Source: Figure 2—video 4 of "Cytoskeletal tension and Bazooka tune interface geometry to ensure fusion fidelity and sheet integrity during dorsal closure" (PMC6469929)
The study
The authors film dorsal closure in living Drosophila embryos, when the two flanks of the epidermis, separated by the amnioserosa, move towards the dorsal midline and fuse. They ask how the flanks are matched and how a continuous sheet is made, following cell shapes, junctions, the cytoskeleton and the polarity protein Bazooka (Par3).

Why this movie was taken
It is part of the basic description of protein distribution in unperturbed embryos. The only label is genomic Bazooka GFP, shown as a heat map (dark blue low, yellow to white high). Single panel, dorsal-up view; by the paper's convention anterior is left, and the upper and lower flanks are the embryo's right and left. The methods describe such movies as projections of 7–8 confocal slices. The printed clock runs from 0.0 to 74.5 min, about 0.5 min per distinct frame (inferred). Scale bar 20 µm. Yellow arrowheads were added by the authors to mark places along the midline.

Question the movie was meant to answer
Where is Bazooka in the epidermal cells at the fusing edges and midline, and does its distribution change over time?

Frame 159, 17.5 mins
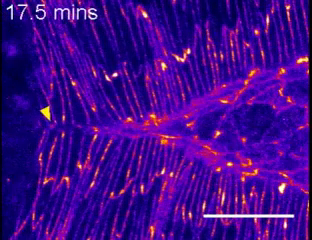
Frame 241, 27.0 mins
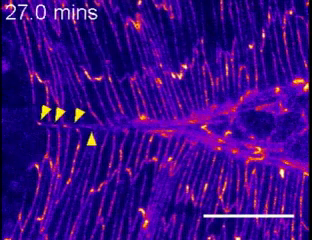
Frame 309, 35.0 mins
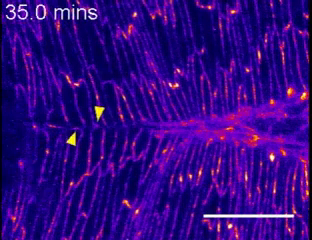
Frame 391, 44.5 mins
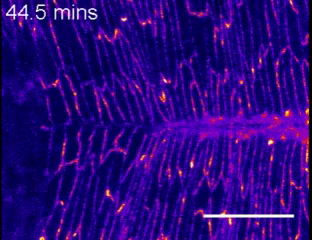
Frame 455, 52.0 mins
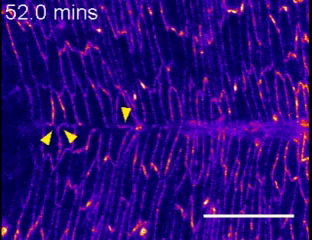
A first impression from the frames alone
Bazooka returns to the midline contact by contact, and younger contacts overtake older ones. Seen: much of the seam is nearly empty of Bazooka after the zipper passes (17.5-18 min). Isolated spots and dashes then appear from about 20 min. One dash forms beside the canthus within about 8 min (50.5-52 min). The last-closing stretch gains a bright line and zigzag by 61.5-63.5 min, while older contacts between it and the brightest spot are still weak at 74.5 min. Inference: recovery is not a simple timer started by contact. A local condition, such as match quality, residual cable or tension, probably gates each contact. Curvature or a focus change could hide some older contacts, but neighbouring side junctions stay visible.

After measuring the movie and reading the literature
Polarity protein returns unevenly along fused fly midline
In one fly embryo, Bazooka reappears patch by patch where the two sides of the skin have fused, and one short stretch lags behind slightly younger neighbours; most older contacts are still ahead, the supposed fast dash straddles an unmarked break in the movie, and variable, tension-linked timing is already in the source paper.

When the flanks of the epidermis meet, their leading edges carry little Bazooka, and the protein must be rebuilt at each cross-midline contact. The first reader saw this return as patchy and out of order.

What this movie cannot test comes first: contact depth, E-cadherin, the exact time of first touch, and cause. The one cause-related test available, seam tilt against Bazooka, was weak (rho = 0.27, p = 0.32, 15 bins).

Patchiness is real: contacts of 80-170 are separated by values below 30, against a 90th percentile of 22-30 for the same path moved into the flank. The example offered as fast recovery fails. Between 49.5 and 50.0 min the movie has an unmarked break: registered correlation 0.34 against a median of 0.90, with refocusing at the left, and cells move 10-28 px in one nominal half minute. About 7-10 min may be missing (inferred). The dash is already bright in the first frame after it.

Younger contacts do not in general overtake older ones: the younger bin is brighter in 36 of 105 pairs and 4 of 14 adjacent pairs. The inversion is one stretch in one embryo. Three adjacent weak bins are passed by 4 of 6, 4 of 5 and 4 of 4 younger bins. The stretch is dimmer than the younger zone in all 50 frames after the break and under three intensity measures, and after normalising to side junctions. It is catching up, from 24 to 52, and the age difference is only about 5-9 min.

The paper already supplies the ordinary reading. Bazooka rises as contacts bend, 11.2 min after contact; appearance delays spread over about 6-18 min in overexpressing stripes and interlocking over about 5-36 min in Baz-GFP controls; wound cuts suggest that tension release promotes recruitment. A 5-9 min inversion lies within that spread. The lagging zone is straighter (0.09 versus 0.17), but two of the brightest bins are nearly flat, so the remodelling link is not shown here.

Residual cable is a poor gate, since the lagging stretch lost its diffuse band first. Depth is not excluded, although side junctions there are well exposed. A compartment pattern cannot be tested without a marker.

The inversion did not repeat in the one other Bazooka movie examined (0 of 1). Figure 2D at 65 min shows a similar undiscussed gap. This is a small case within known variability, and timing across 50 min in this movie should not be trusted.

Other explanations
1) Depth or focus difference along the curved seam. FOR: focus drifts and is reset; only 7-8 slices are projected. AGAINST: flank junctions beside the lagging stretch are as bright as or brighter than beside the bright one (33-35 versus 19-24). The seam itself could be deeper; not excluded. About 0.2.
2) Segment-compartment pattern. FOR: Fig 2E's fusing-interface trace looks uneven. AGAINST: text calls fusing-interface Baz comparable in stripe and interstripe. No compartment marker here. About 0.1.
3) Residual cable or amnioserosa material. FOR: paper reports reciprocal actomyosin and Baz. AGAINST: the lagging stretch lost its diffuse band first, and the younger one shows its line under the band (59 min). About 0.07.
4) Gating by match quality beyond known scatter. Not measured; no evidence favours it. Cell bunching does not separate the stretches cleanly. About 0.08.

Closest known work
PMC6469929 (opened; the source) is the nearest: same protein, tissue and event, with contact- and bending-linked recruitment, plotted spread of delays and a tension link. What is left as new is only that, in this one embryo, one stretch stays behind younger ones. PMC7665897 (opened at matching passages): Steppke and midline sealing; no Bazooka seam timing found; it cites Pickering et al. 2013 on Par3/Bazooka in dorsal closure and wound healing (not opened). PMC3994776 and PMC5339884 (search openings only): wound re-epithelialisation, and Shot in zippering; no Bazooka timing seen.

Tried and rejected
Seam tilt as a correlate of Bazooka: rho = 0.27, p = 0.32, 15 bins; does not establish the remodelling link. General age inversion: rejected, 36 of 105 pairs, rho = -0.20 for ridge and -0.07 for onset. Peak band time as contact age: too blunt. E-cadherin seam tracing as a control: the path jumped off the seam, discarded. Pre-break kinetics in material coordinates: contaminated by author arrows and focus loss. Cell bunching: no clear separation. Full heat-map inversion was imprecise (median colour distance 9), so the red channel was used; palette index and luma agree.

